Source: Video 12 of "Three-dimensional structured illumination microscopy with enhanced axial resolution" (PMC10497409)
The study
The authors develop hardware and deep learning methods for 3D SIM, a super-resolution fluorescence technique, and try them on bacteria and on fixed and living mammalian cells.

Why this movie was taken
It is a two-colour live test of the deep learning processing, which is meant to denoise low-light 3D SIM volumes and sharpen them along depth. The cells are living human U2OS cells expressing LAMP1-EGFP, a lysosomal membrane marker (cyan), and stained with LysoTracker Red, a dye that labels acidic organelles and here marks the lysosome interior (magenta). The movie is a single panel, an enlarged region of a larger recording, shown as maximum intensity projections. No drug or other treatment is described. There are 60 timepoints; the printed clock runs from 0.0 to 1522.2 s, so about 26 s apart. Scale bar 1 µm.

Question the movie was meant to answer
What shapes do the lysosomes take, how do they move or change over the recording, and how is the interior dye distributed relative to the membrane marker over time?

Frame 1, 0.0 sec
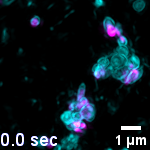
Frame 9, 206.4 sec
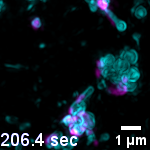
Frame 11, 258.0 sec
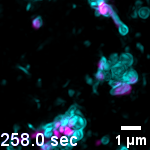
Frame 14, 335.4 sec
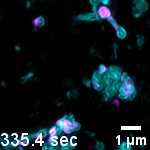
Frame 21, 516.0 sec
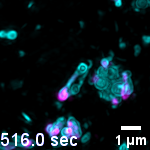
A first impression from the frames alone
Dye-rich and dye-poor ends held on what look like continuous membranes, as a recurring motif. Frames show LysoTracker confined to one end of several linked LAMP1 structures. The tethered pair's ring stays almost empty from about frame 5 to frame 59, although dye often reaches partway along its tube. The lower group's rod is filled at its base but not its tip (frames 1-9). The second ring stays dye-poor on a dye-bearing group, and a dye-free lobe stays on the dye-rich body (frames 29-60). Established: LysoTracker is a small weak base trapped by acidity, so an open, equally acidic lumen should fill within seconds over 1-2 µm. Inference: the ends are chemically separate compartments, through a lumenal septum or closed pore, a pH drop from uneven proton pump and leak, or displacement of lumen by internal membrane. Several cases argue against one accident.

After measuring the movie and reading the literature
Acid dye stays at one lysosome end
In one living human cell, a dumbbell-shaped lysosome keeps an acid-seeking dye at one end and partway along its tube while the ring at the other end stays nearly empty for most of 25 minutes; the source paper already reports this, and the cause is untested.

What cannot be tested comes first: these movies have no pH readout, no lumen tracer and no resolved neck. They show where dye is, not why.

Lysosomes are usually drawn as single acidic bags. Here one LAMP1-positive structure looks like a dumbbell: a body bright with LysoTracker, a tube, and a terminal ring with little dye. The ring's interior is at or near zero in 29 of 31 sampled frames while its rim stays bright. Dye reaches about three quarters or more of the way to the ring in 15 of 29 sampled frames and falls short in 14. In frame 60 dye appears near the tip, which goes against a permanent block, although the colours are out of step there.

Size alone is an unlikely cause: about 30% of rings with radii of 2.5-3.5 px contain dye, though overlap in projection may help them, and one isolated 0.45 um vesicle is clearly stained. Raw data near 774 s show the same contrast. They also show weak signal in the ring, above a LAMP1-only object in 8 of 8 views, and dye almost up to the ring. 'Dye-poor' is right; 'dye-free' is not shown.

The recurring motif is weaker. Only 1 of the 4 named structures is confirmed as claimed. The second ring is dye-poor in 16 of 19 frames at zero, but its neck is unresolved. The rod's tip carries dye in 4 of 8 frames. The upper lobe wanders and overlaps the dye in 8 of 32 frames. Another cell, Video 11, offers one look-alike at one timepoint, picked by eye.

Colours are recorded in turn, so fast moves pull dye off the membrane. In frames 17-28 a second dye-free limb runs beside the first, so membrane continuity and ring identity through the flip are uncertain.

My best reading is unequal acidity or dye capacity within closely linked lysosomes, about 0.5. Touching organelles are next. Coexisting acidic and neutral lysosomes and LysoTracker-negative tubules make either ordinary. A septum or closed pore is inference only.

Most decisively, the authors already report it. Their text describes compartmentalised LysoTracker within single lysosomes, stable for about 25 minutes, and suggests pH differences. Figure 5k arrows the filled and unfilled ends of this very structure. What is left is a few numbers and a second dye-poor ring. I score it low.

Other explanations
1. Two separate organelles touching, or parallel tubules, about 0.27. For: frames 17-28 show a second dye-free limb and small ring beside the dyed limb; ring identity across the frame 16-18 flip is ambiguous. Against: the dye tail lies within 2 px of a LAMP1 limb that meets the ring in 7 of 7 sampled frames from 21 to 31. That is weak, because in frames 5-15 the same offset is 0.5-3.5 px.
2. Open lumen with unequal dye binding or retention, about 0.15. For: body saturated, tube graded, raw dye nearly reaches the ring; the paper suggests limited dye turnover. Against: denoised tube dye falls to zero close to the ring.
3. Artefact of size, depth, denoising or histogram-matched bleach correction as the whole explanation, about 0.05. For: exact zero in the ring is partly processing and display floor. Against: dyed rings of similar radius and raw data.
4. Lag between colours. At about 0.39 s per plane a volume takes seconds. It explains displaced magenta in frames 17, 18, 33 and probably 60, not the quiet stretches.

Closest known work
PMC10497409 (source, opened) is nearest: same structure, same observation and same pH suggestion. Left as new: only numbers (dye reach along the tube, ring signal in raw data) and the second dye-poor ring.
PMC5026700 (opened): acidic LysoTracker-positive endolysosomes and neutral LysoTracker-negative terminal lysosomes, transient fusion and tubule budding; differs in being separate organelles in NRK cells, with tubules that carry the parent's lumenal dye.
PMC9130654 (review, opened): cites LysoTracker-negative LAMP1 tubules in autophagic lysosome reformation (Yu 2010), non-uniform LysoTracker in dendritic-cell tubules (Vyas 2007) and pH and calcium gradients along macrophage tubular lysosomes (Suresh 2021; PMC8522270 unavailable). Primary papers not opened.
PMC6697732: seen in search only.

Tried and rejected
Small size alone: unlikely, given dyed rings of similar radius and an isolated vesicle, with overlap in projection as a limit and 0 of 8 at the largest radius. Pure denoising artefact: unlikely given raw panels. Rod as a stable dye-poor tip: rejected, 4 of 8 frames dyed. Lobe as a fixed dye-free part: not supported. Frame 60 as proof of filling: left open. Lateral peaks at frames 36 and 48 picked up the neighbouring group and were discarded; body-to-ring length at frame 33 is inflated by colour lag; the denoised ring fit at view 177 missed the ring. PMC3392749, tried from memory, was unrelated.

